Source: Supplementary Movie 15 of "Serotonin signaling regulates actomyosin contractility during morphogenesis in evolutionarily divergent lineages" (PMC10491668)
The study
The authors film living Drosophila embryos during germ-band extension, when the ectoderm lengthens along the head-to-tail axis as cells exchange neighbours. They alter serotonin, its receptors and related signals, and test what these do to Myosin II (MyoII) and tissue movement.

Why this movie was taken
It examines the serotonin receptor 5HT2B by RNA interference. Left panels: MyoII (sqh::mCherry, tagged regulatory light chain). Right panels: E-cadherin (Ecad::GFP), which marks cell-cell junctions, in the same embryos. Top: control (water-injected, according to the paper's matching figure). Bottom: embryo injected with 5HT2B double-stranded RNA. Both are shown in greyscale. Live 100X spinning-disk imaging of the ectoderm; the clock runs from 00:00 to 20:00 (min:sec), about 15 s per frame. Scale bar 10 µm. Companion movies are maximum projections of 10 apical planes 0.5 µm apart; this is probably the same, but the available description is cut off. Orientation is not labelled.

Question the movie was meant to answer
Does knocking down 5HT2B change the amount or distribution of MyoII, at junctions or across the apical cell surface, compared with control?

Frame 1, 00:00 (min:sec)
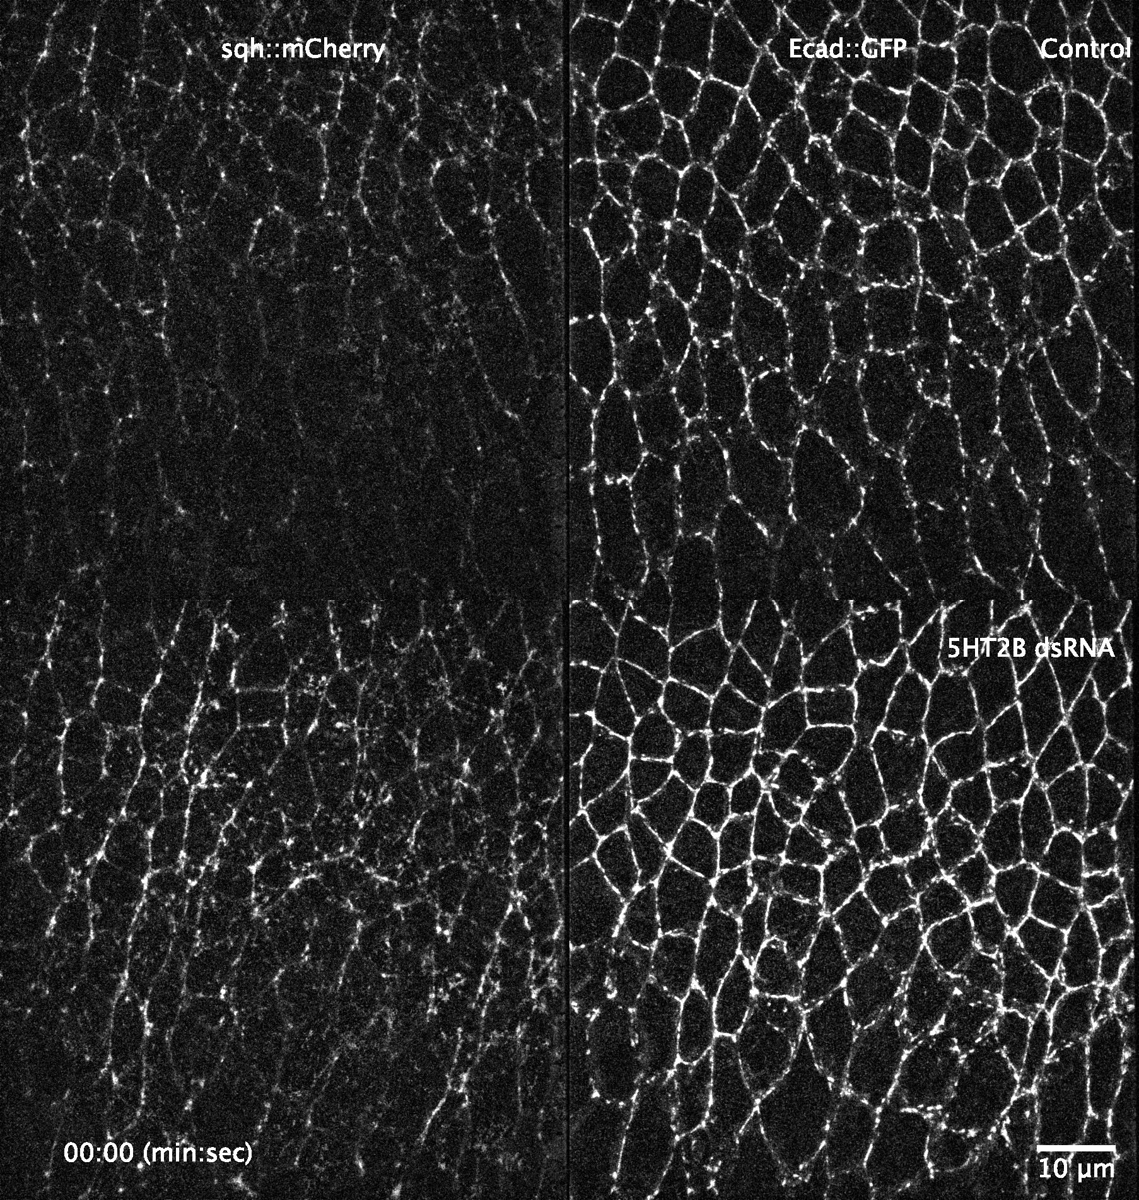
The ectoderm is a single-layered epithelium whose cells are joined by E-cadherin and pulled on by actomyosin. In normal germ-band extension, Rho1 and Rok activate MyoII in two pools. A pulsing medial-apical web depends largely on Gα12/13 and RhoGEF2, while a junctional pool, driven through Gβγ and Dp114RhoGEF, is enriched on contacts between anterior and posterior neighbours. Shrinking those contacts lets cells exchange neighbours and lengthens the tissue. GPCRs feed both pools, so depleting 5HT2B asks whether this serotonin receptor raises or restrains MyoII.

Both tissues are intact and already planar-polarised: MyoII lies mostly along contacts running up and down the field and links into multicellular lines, so the head-to-tail axis is probably left-right. Cells toward the lower edge are larger and stretched, perhaps because they lie nearer the ventral midline and were pulled during mesoderm invagination.

The 5HT2B-depleted embryo already has stronger junctional MyoII, with more apical clusters within cells, whereas control MyoII is sparse and fades toward the stretched cells. This would fit a restraining role for 5HT2B, but its E-cadherin is also brighter and more continuous, so differences in stage, position or focal depth between these two embryos could contribute.

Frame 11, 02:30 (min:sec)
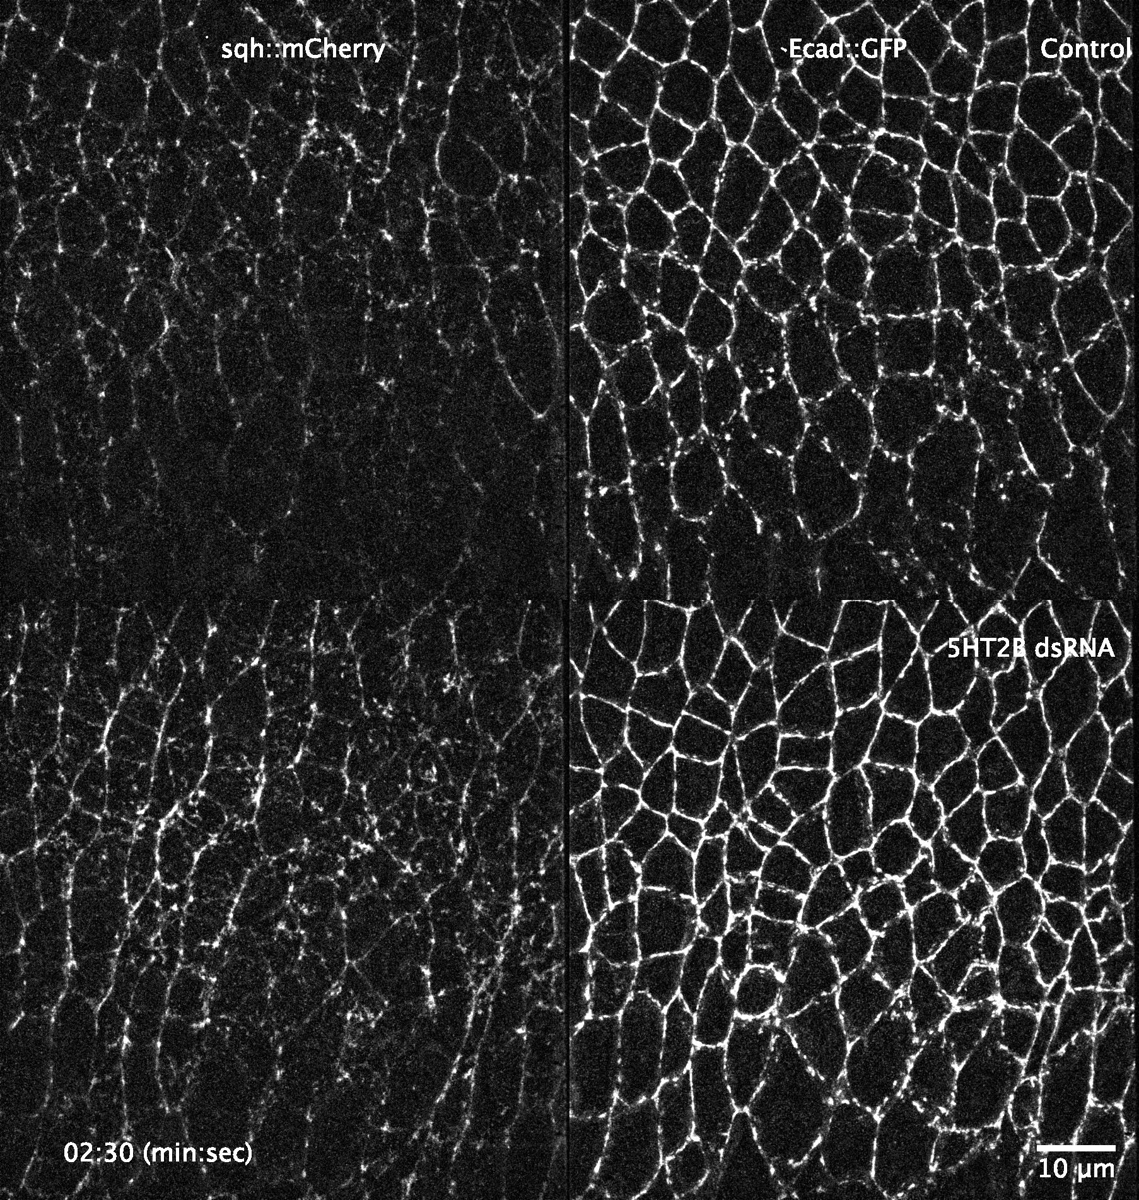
Both ectoderms are already converging and extending, under two MyoII behaviours, one lasting and one short-lived. Cells farther from the presumed midline move toward it at about 2 µm/min while cells next to it hardly move, and the tissue lengthens head to tail. In the 5HT2B-depleted embryo, one neighbour exchange completes: two cells adjacent along head-to-tail lose their contact by about 01:45, and the cells on either side of it meet through a new one.

MyoII keeps its long, multicellular lines along the same contacts there, while clusters inside cells fade in some places and appear in others. This fits a medial-apical web that assembles and disperses in pulses, alongside a steadier junctional pool. One cell near the stretched population becomes rounder with a strong E-cadherin outline, though its apical area falls only slightly, from about 37 to 32 µm².

Control MyoII rises modestly away from the stretched cells, with clearer junctions and a new apical cluster. The depleted embryo still carries more in both pools. The control's rise leaves a difference in stage as a plausible contributor, so this interval does not isolate the receptor's effect.

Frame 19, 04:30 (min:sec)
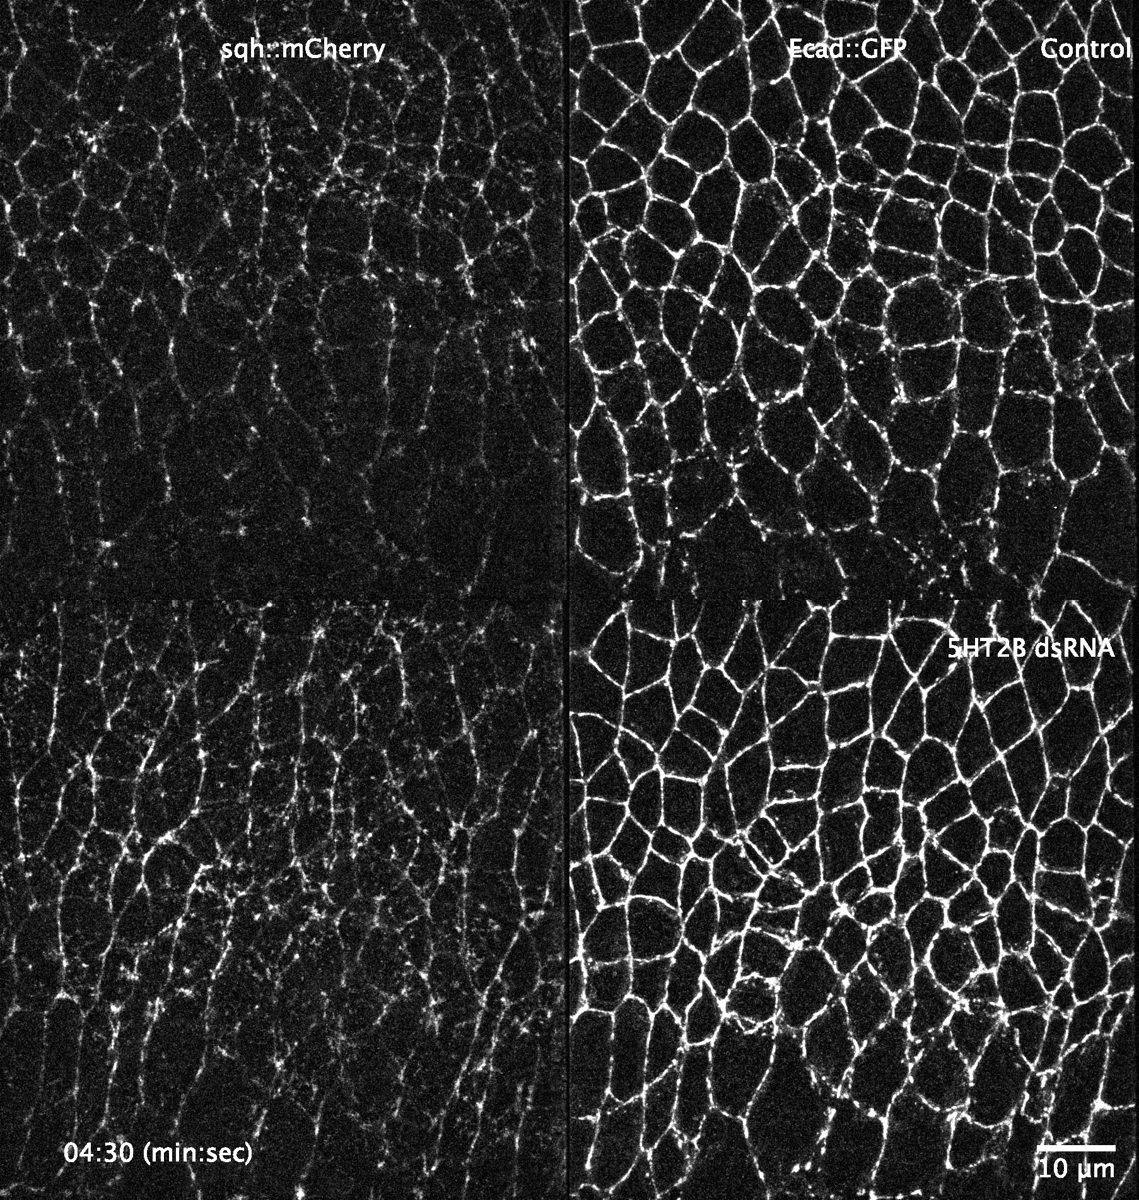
The control ectoderm is consolidating its junctions while MyoII becomes better organised on them. Around the large cells nearest the presumed ventral midline, E-cadherin goes from scattered puncta and broken outlines to more continuous borders, and these cells become less elongated. Adhesion clusters are probably coalescing as the epithelium recovers from mesoderm invagination, although surface flattening into the imaged planes would look similar. Control MyoII now traces more complete cell outlines and reaches further along contacts between these larger cells, though it remains weak there.

In the 5HT2B-depleted embryo, neighbours keep exchanging. Beside the stretched population and in the mid-field, head-to-tail neighbours part by about 03:15, and new contacts grow between the cells that had been separated across the other axis. The long MyoII lines persist while many coarse mid-field apical clusters give way to finer, scattered ones, as expected if medial webs turn over in pulses.

Depleted junctions still carry more MyoII than control, but the gap has narrowed slightly. That keeps a stage difference plausible alongside a restraining role for the receptor.

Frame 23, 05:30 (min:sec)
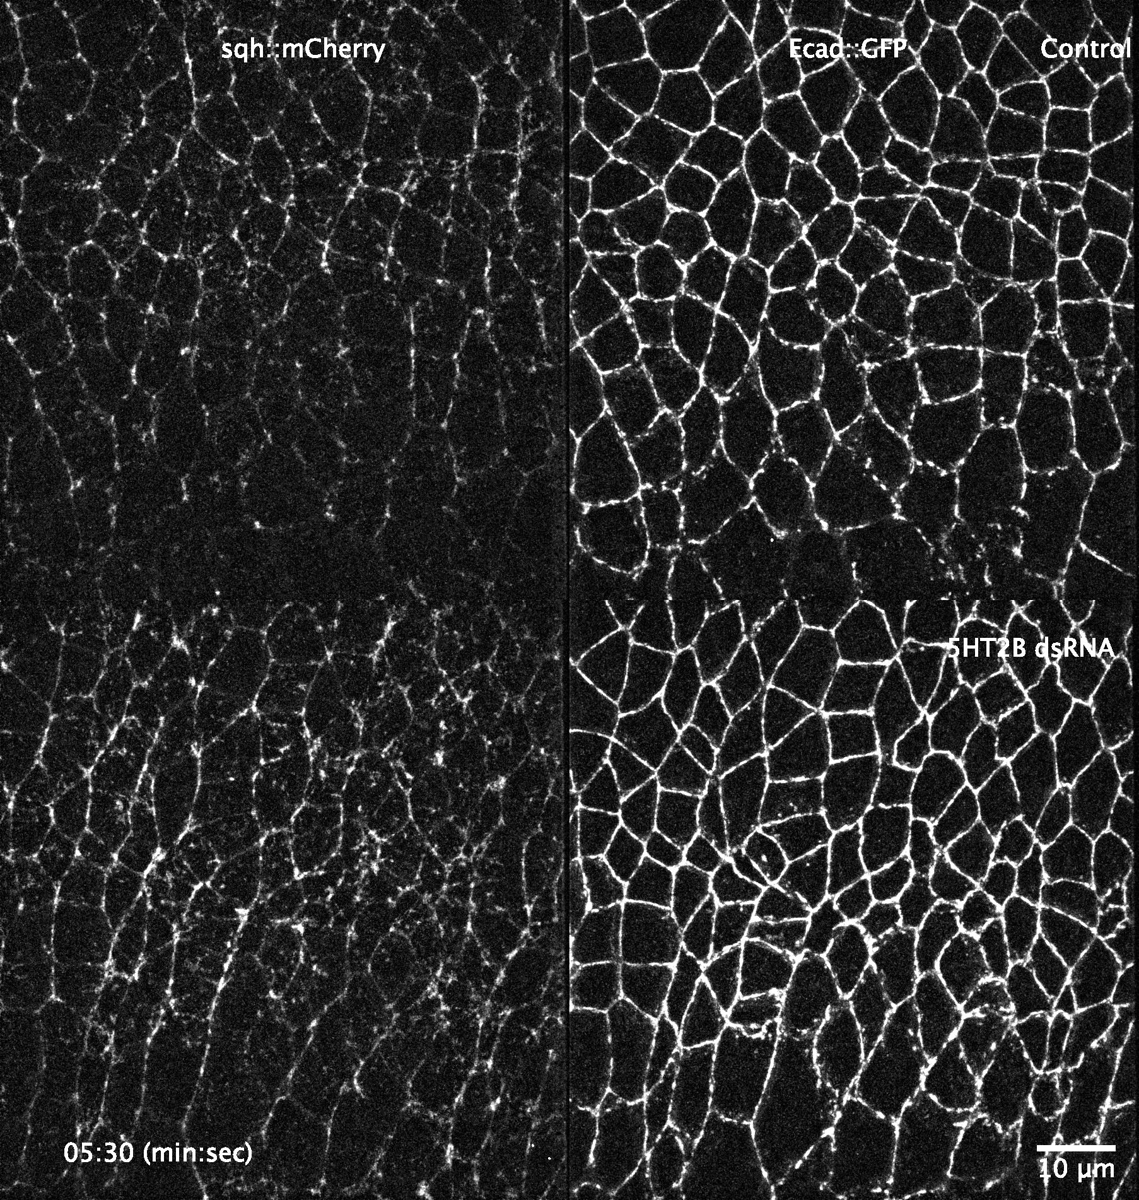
Both ectoderms are converging toward the presumed ventral midline and lengthening head to tail through neighbour exchange. Since 00:00 the control field has shortened by roughly a fifth across the embryo and lengthened by a similar fraction, and the depleted field by nearly as much. In each, cells farther from the midline move toward the stretched population, which shifts less. Exchanges carry this: in control, a pair of head-to-tail neighbours separates and the cells across the gap form a lasting new contact, and in the 5HT2B-depleted embryo such contacts lengthen near the stretched population and in the mid-field.

At the edge of the stretched population in the depleted embryo, the rounded cell flattens over about a minute, from about 36 to 27 µm², while its E-cadherin border becomes ruffled and punctate. It has no matching strong MyoII focus at 05:30, so its membrane may be buckling as neighbours press in; active constriction or sinking of the apex remains possible.

Depleted MyoII still forms long lines as medial clusters shift between cells. Control MyoII stays weaker, especially near the midline. Similar convergence in both embryos shows that the extra MyoII has not halted movement.

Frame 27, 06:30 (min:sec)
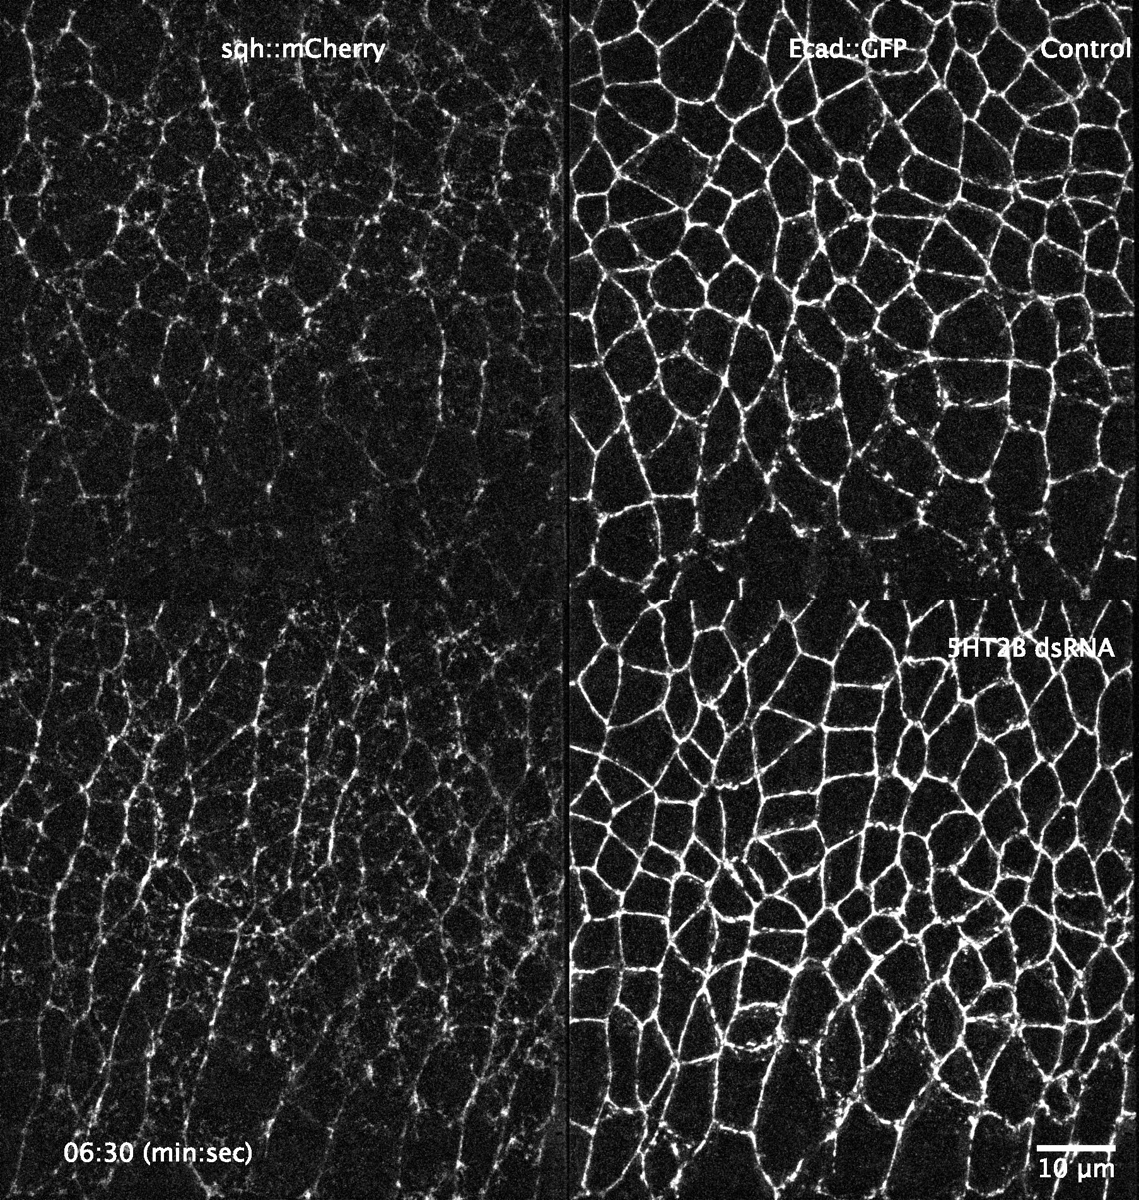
The control ectoderm is now building a stronger medial-apical MyoII pool. Clusters appear across several mid-field cells from about 05:45–06:00, then thin there by 06:30 as others gather farther from the midline, so the pulse moves rather than staying put. One elongated cell there shrinks to a small apex as clusters gather over it, consistent with a medial pulse tightening the apical web. Junctional MyoII also reaches further toward the presumed midline, where the largest cells remain nearly bare. This spreading makes a stage difference between the embryos more plausible.

In the 5HT2B-depleted embryo, coarse mid-field clusters thin out until about 06:15 while MyoII sharpens into parallel lines on the contacts that neighbour exchange would shorten. Depleted junctions still carry more MyoII. The medial difference has become small only away from the midline; across the field, depleted clusters still cover about three times as much apical area. Timing and place within pulses therefore affect any single comparison.

The ruffled apex that flattened earlier reopens into an oval. This argues against sustained constriction or ingression and favours temporary buckling or local movement in depth.

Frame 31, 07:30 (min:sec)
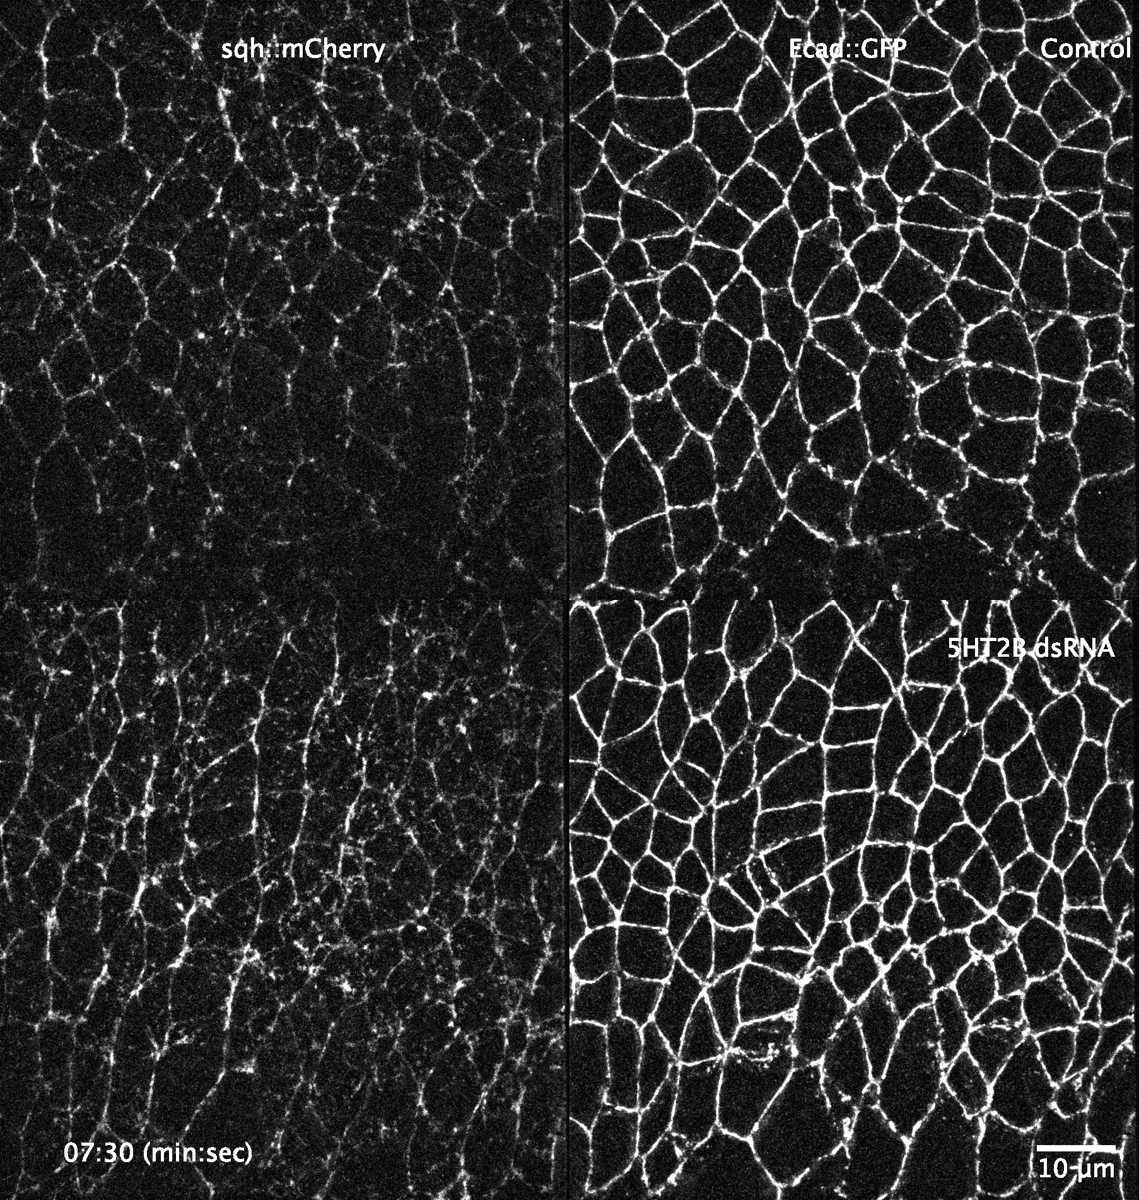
The medial-apical MyoII pools continue to turn over locally, although the amount across each field barely changes, because clusters fading in one group of cells are replaced in another. In the 5HT2B-depleted embryo, coarse clusters gather from about 07:00 over a patch of compact mid-field cells, while the multicellular lines persist but look more broken than before. In control, several of the medial clusters seen at 06:30 have faded. A remaining focus lies beside a few small cells that narrow and whose E-cadherin contacts buckle, as expected if local contraction shortens membrane faster than it is removed. Depleted junctions remain richer in MyoII.

The depleted cell that had reopened near the stretched population begins to crumple again, with beaded E-cadherin across it. It also loses contact with a head-to-tail neighbour just as the cells on its outer and midline sides begin to meet beside it. An exchange going on around it is therefore a plausible source of squeezing.

Control's broken borders near the presumed midline become more continuous, and a new contact opens between two cells at a completed exchange, so junctions consolidate and rearrange despite weak MyoII there.

